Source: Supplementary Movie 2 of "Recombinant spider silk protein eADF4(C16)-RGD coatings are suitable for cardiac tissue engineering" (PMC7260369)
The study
The authors culture heart cells from 3-day-old rats on glass coated with the engineered spider silk protein eADF4(C16)-RGD, which carries an RGD cell-adhesion motif, and compare attachment, survival, responses to stimuli and beating with cells on control coatings such as fibronectin.

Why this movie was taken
It is an example of the recordings used to analyse beating. If the match is right, it shows cardiomyocyte-enriched ventricular cells on fibronectin in 10% fetal bovine serum. Cells attached overnight, spent 48 h in the test serum, then had fresh medium overnight before filming. Single greyscale panel, live cells, no fluorescent marker visible. Recordings are described as 10 s long; the file has 143 frames. No clock or scale bar.

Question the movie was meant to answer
Do the cells beat on this coating and serum level, and if so, how often, how regularly and how fast do they contract?

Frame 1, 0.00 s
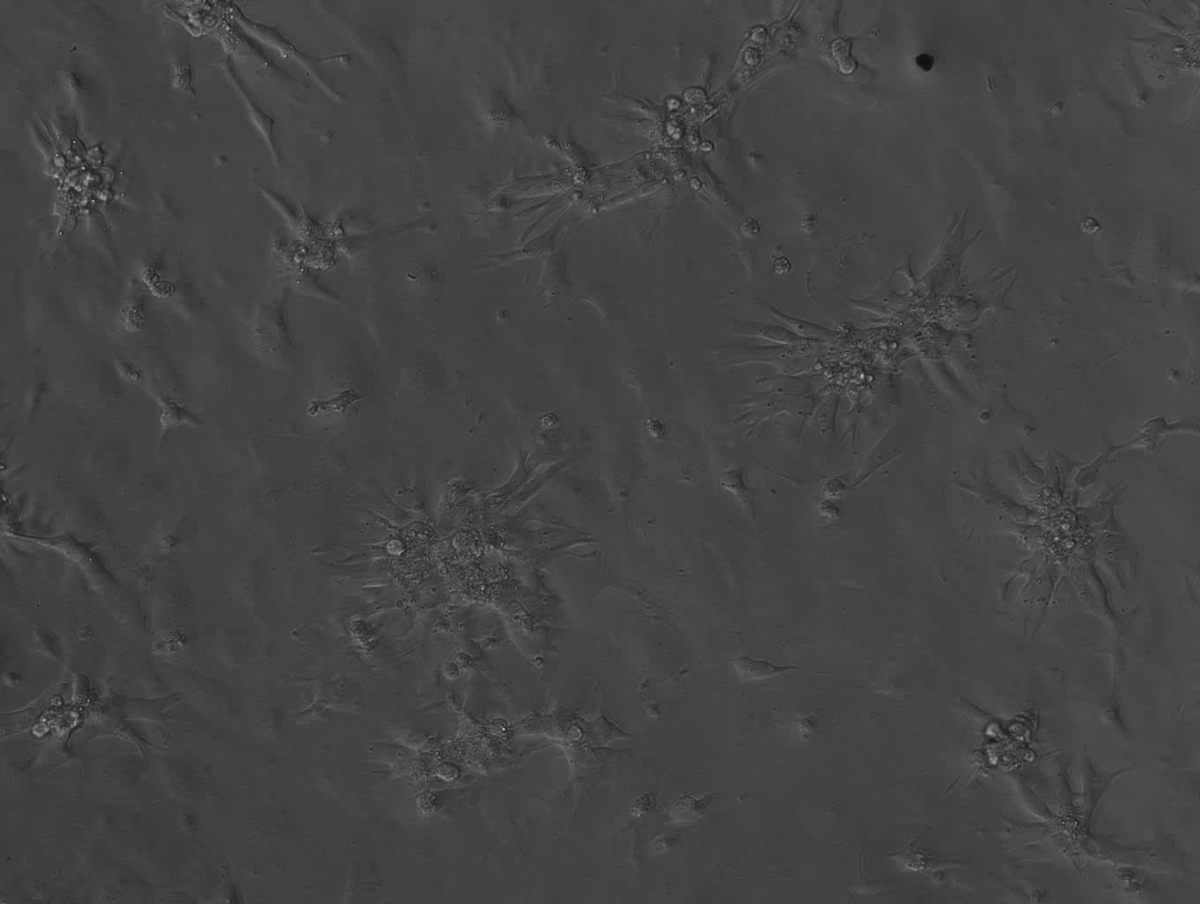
These are probably neonatal rat ventricular heart cells holding on to the coating through integrins, which link it to the actin cytoskeleton and, in cardiomyocytes, to the sarcomeres. Fibronectin and the engineered silk both offer RGD motifs to integrins, so the mechanism does not tell us which coating this is. In two other recordings from this study the cells form flat, nearly continuous sheets, while a third shows islands like these. If the files are numbered like the movies, the island recordings are the silk ones, so silk is at least as likely as fibronectin here. From other work, such young cardiomyocytes often fire spontaneously: an action potential opens L-type calcium channels, the sarcoplasmic reticulum releases more calcium, and the sarcomeres shorten until calcium is pumped back. Connexin gap junctions pass the excitation between touching cells, so a cluster can beat as a unit.

The cells have gathered into about a dozen scattered islands rather than a sheet. Each has a thick granular core and tapered, spread processes radiating outward, which suggests firm anchorage under tension. A few islands are joined by cellular strands, possible routes for conduction, while others look isolated and may keep their own pace. Very flat, faint cells between them are probably fibroblasts or other non-myocytes, though without a marker this is a guess. Rounded cells on the islands and alone are weakly attached, dying or dead. One still frame cannot show whether any cluster is contracted or relaxed, so beating remains unestablished.

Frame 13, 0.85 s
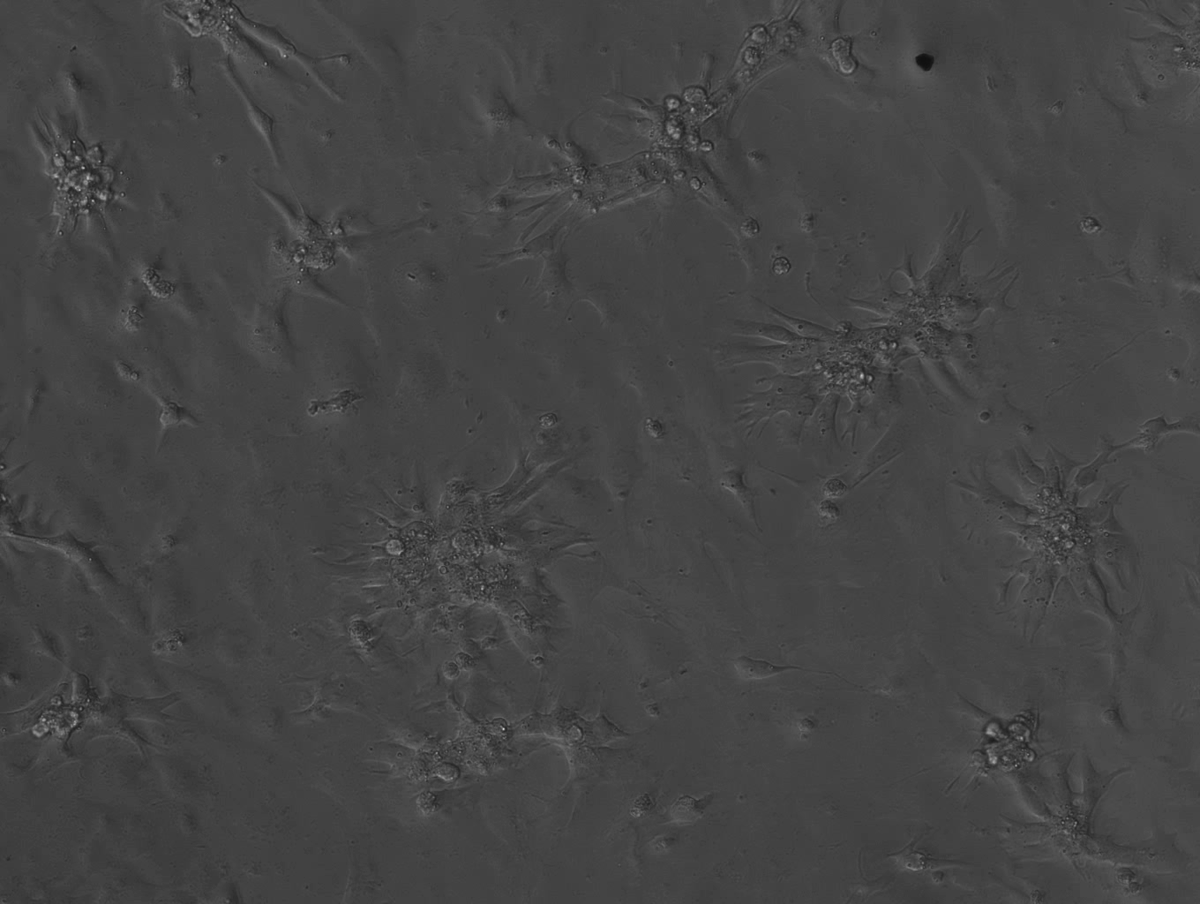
The islands are at rest through this first 0.85 s. Every core, process and surface cell holds its position, with no inward pull and return in any of them, including the compact islands joined to long cellular strands. The faint change in sharpness at the end of the interval affects the whole field at once, as a picture refresh would, and does not mark a weak twitch.

In other neonatal rat cultures a twitch usually lasts a few tenths of a second and spontaneous rates vary widely, so these myocytes may simply be between action potentials, with calcium low and sarcomeres relaxed. The unchanged outlines of the processes fit intact adhesions but do not show whether the cells are excitable. Neither rate nor coupling between islands can be judged yet.

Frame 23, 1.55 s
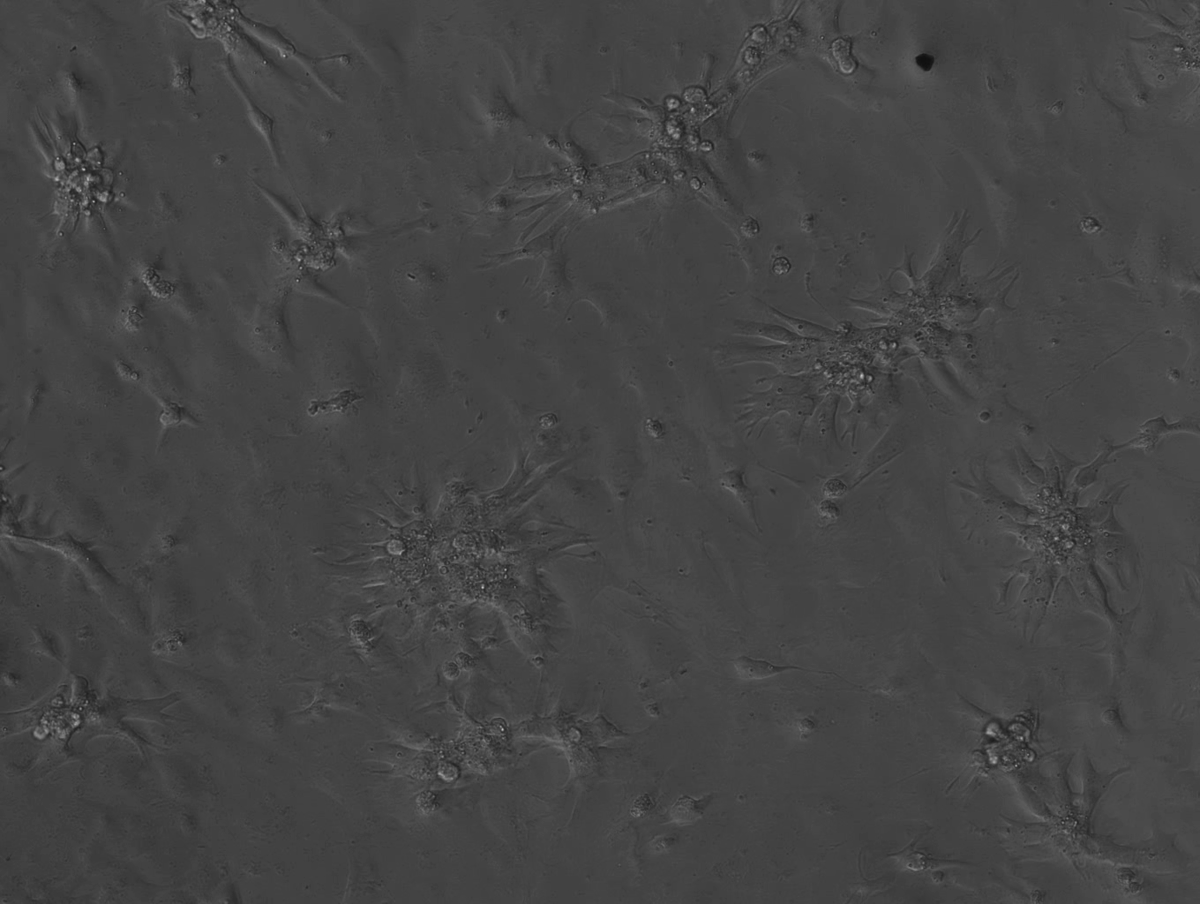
The first beat begins. A compact rosette island, on the side of the central pair away from the branched island, pulls inward at about 1.48 s. By 1.55 s the large central island, its smaller neighbour and the other islands on that side are contracting together. The central pair was still at 1.48 s and has reached about two-thirds of its full movement one frame later. Processes and surface cells move inward toward the cores, and the rounded cell on the smaller island turns from flattened to rounder as the tissue beneath it shortens. Loose cells nearby stay put, so this is not movement of the field or a focus change.

Such an abrupt start fits an action potential releasing calcium, with myosin then shortening the sarcomeres against anchored process tips. The branched, double-cored and radial islands are still at rest. The rosette's slight lead could mean that excitation starts near it and spreads, but one onset cannot separate spread from independent pacing.

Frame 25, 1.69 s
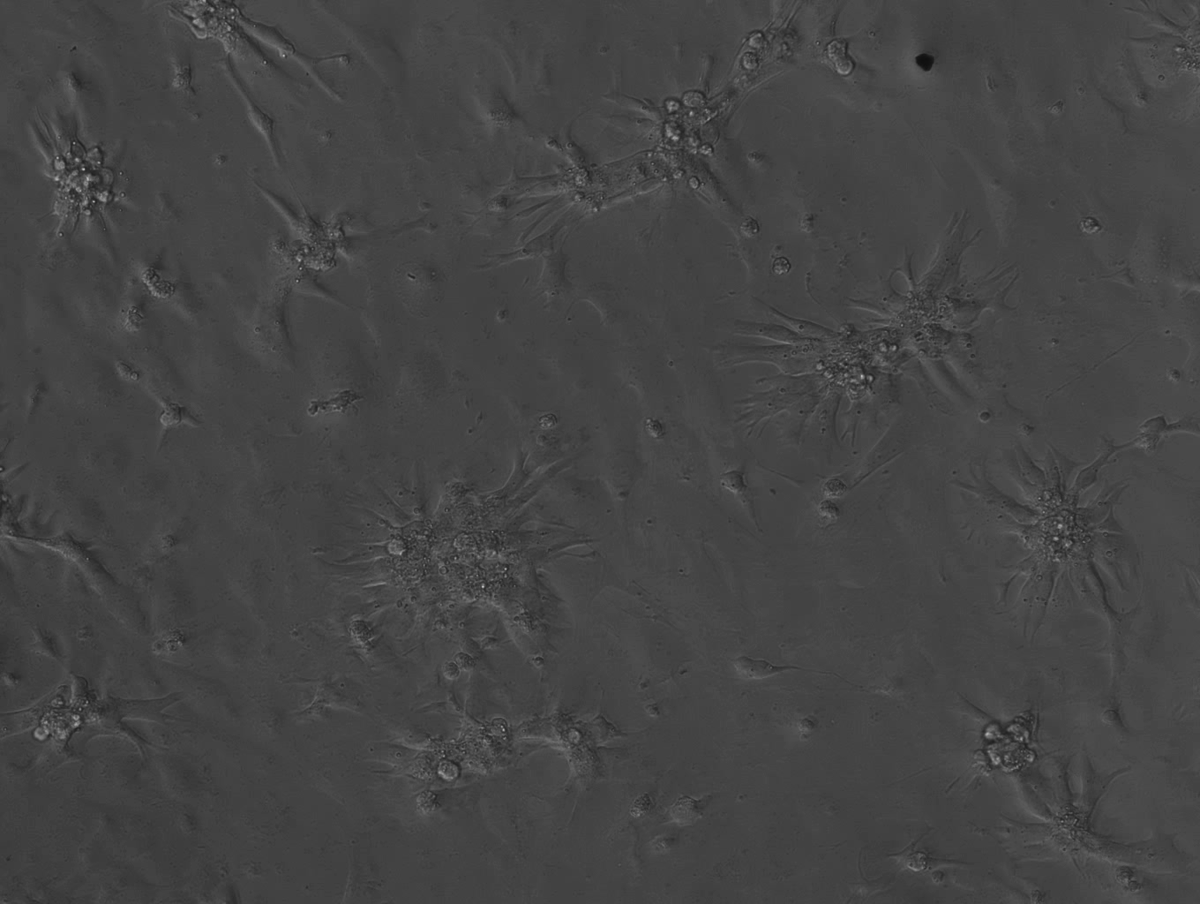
The contraction now reaches the rest of the field. The radial island, and an island beyond it with a mound of rounded cells and a long tail, are about three-quarters contracted at 1.62 s. The branched island has made about 40% of its movement by then and over 90% by 1.69 s, and the double-cored island follows slightly behind it. On the branched island, core cells move toward the strand beneath them, cells on the upper strand slide along it toward the core, and the paired cell beside the strand is drawn toward it. Processes of the double-cored and radial islands converge on their cores, while process tips, loose cells and debris hardly move.

The central pair reaches its peak in the same interval. The order runs from the rosette at 1.48 s, to the central pair at 1.53 s, the radial island at 1.60 s, and the branched and double-cored islands at 1.63 to 1.66 s. This fits excitation conducted across the field, probably through flat cells between the islands, since few bridges are visible. The whole crossing takes about 0.17 s. Independent pacemakers that happened to fire close together remain possible after one beat.

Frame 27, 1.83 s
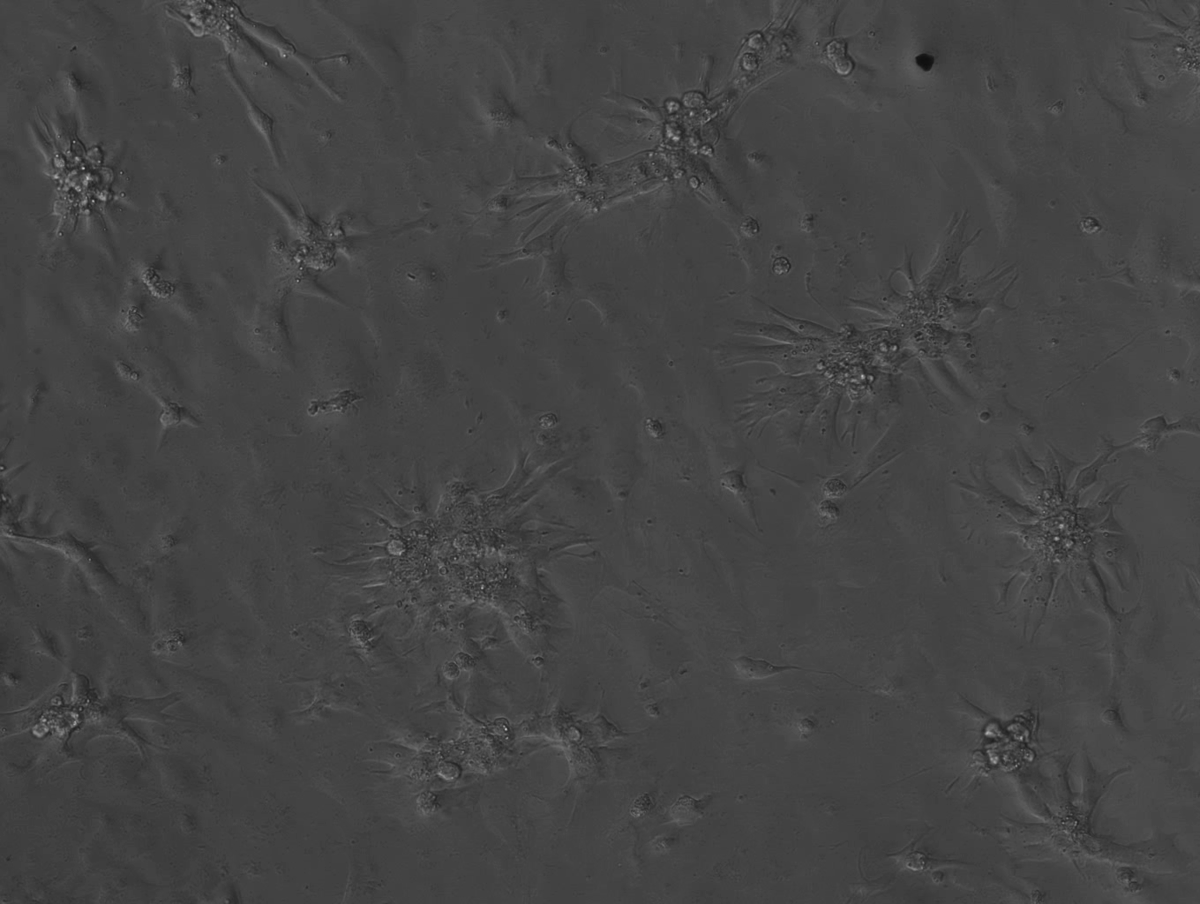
The central pair begins to relax while the branched island holds its contraction. Both central islands are still near full contraction at 1.76 s. By 1.83 s the large one keeps about 60% of its movement and the smaller one about 70%, and the rounded cell on the smaller island flattens and drops back as the tissue under it lengthens. The rosette, which fired first, is further along, and the radial island and the mounded island beyond it have started back too. As calcium is pumped into the sarcoplasmic reticulum and expelled, crossbridges detach and the stretched processes draw the cores out again.

The branched island stays at its peak through 1.83 s, although it started only about 0.1 s after the central pair. Its longer hold is therefore more than a delayed start, and could come from a longer action potential, slower calcium removal or a different mechanical load. The double-cored island is also still contracted.

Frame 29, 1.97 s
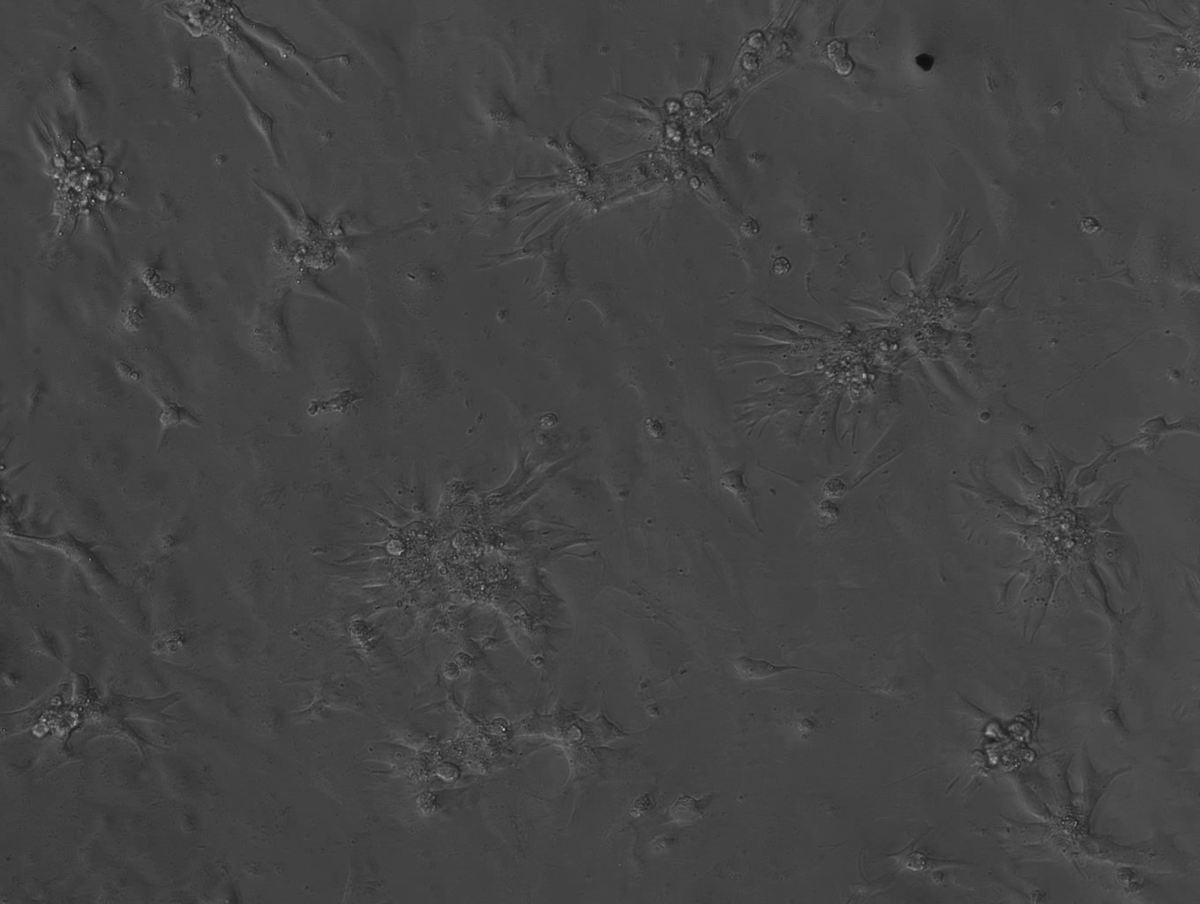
The central pair has almost finished relaxing. About a quarter of its movement remains at 1.90 s and about 15% at 1.97 s, with the surface cell on the smaller island back in its flattened resting shape. The return is fast at first and then trails off, as expected when falling calcium releases crossbridges and the anchored processes recoil elastically. From half-contraction to half-relaxation the pair's twitch lasted about 0.3 s. The radial island and the mounded island beyond it are also close to rest.

The branched island still holds nearly full contraction at 1.97 s. The double-cored island behaves differently in its two halves: one core is already relaxing, while the core carrying more rounded cells shifts a little further and peaks at 1.97 s. Probably the core that is still contracted pulls harder on the shared tissue as its partner lets go. These islands thus share one beat but differ in how long they hold tension.

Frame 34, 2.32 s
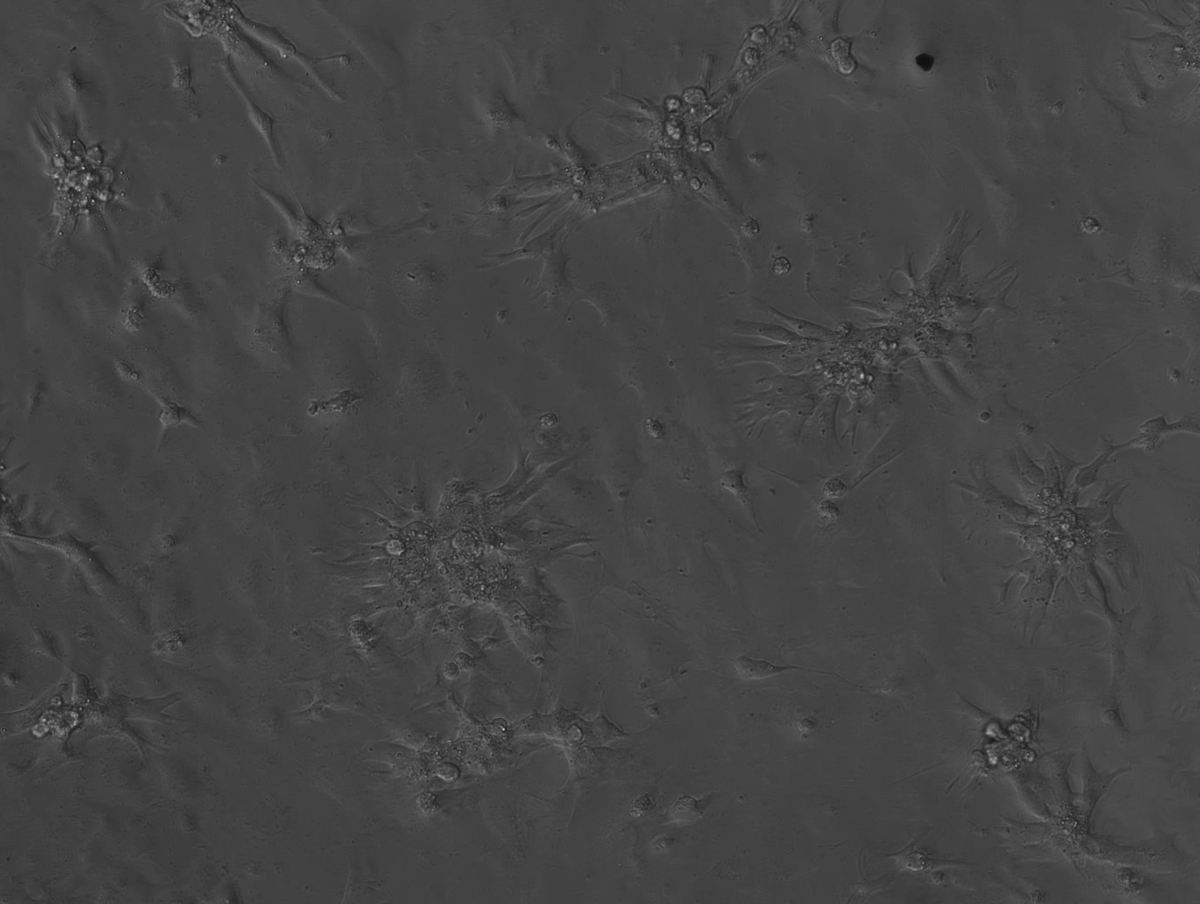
The branched island now relaxes, completing its first beat. From about 2.04 s the rounded cells on its core and along its upper strand move back away from the strand and core, opposite to their shift at 1.62 to 1.69 s, and the paired cell slides back out. Half the return is over by about 2.13 s and roughly 85% by 2.25 s, while nearby loose cells and the debris stay still.

Calcium is probably being returned to the sarcoplasmic reticulum and expelled by sodium-calcium exchange, so crossbridges detach and the stretched, anchored tissue recoils. Between half-contraction and half-return this island stayed shortened for about 0.5 s, against about 0.3 s in the central pair, a real difference between islands in the same dish. Shortening took less than 0.1 s and the return about 0.15 s.

The double-cored island recoils over the same period and reaches rest by about 2.2 s. The radial and central islands had mostly relaxed earlier, so the whole field is now at rest after one beat. One beat still gives no rate or regularity.

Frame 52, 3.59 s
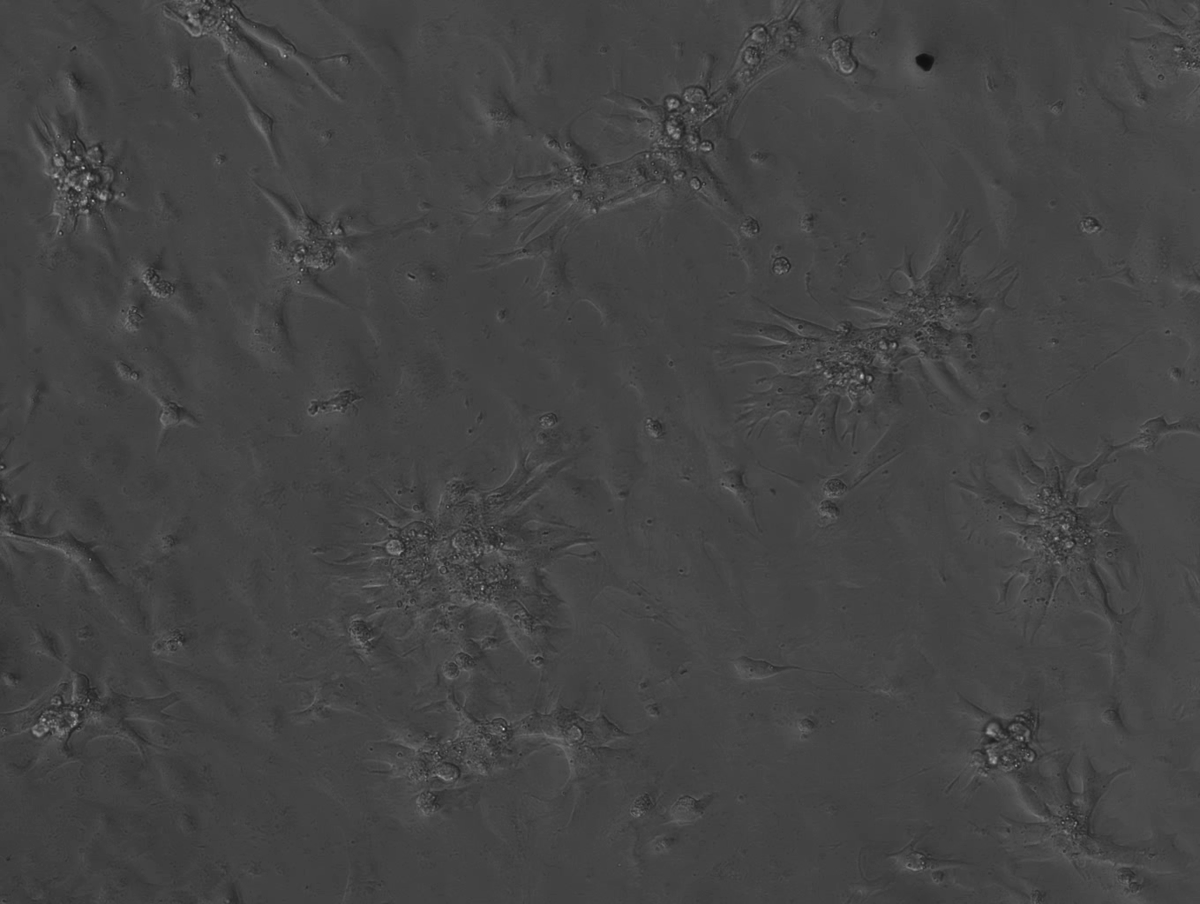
The islands are probably resting between beats. After the branched island's recoil, its core and the rounded cells along its strand stay in the relaxed position through 3.59 s, with no second pull. The radial and double-cored islands show only faint contrast changes in their granular cores, no larger than the flicker between neighbouring frames. The central pair also shows no new twitch.

If the branched island's movement was a true beat, its next one has not come within about 1.9 s of its onset at 1.69 s. That would put its current pace below roughly 32 beats per minute, unless a much weaker twitch went unseen. In other young rat myocytes, pacing depends on slow diastolic depolarisation, carried partly by HCN channels and sodium-calcium exchange, while resting potassium current opposes it. A slow climb to threshold could explain this pause, but voltage and calcium are not visible here. Regularity still needs more beats.

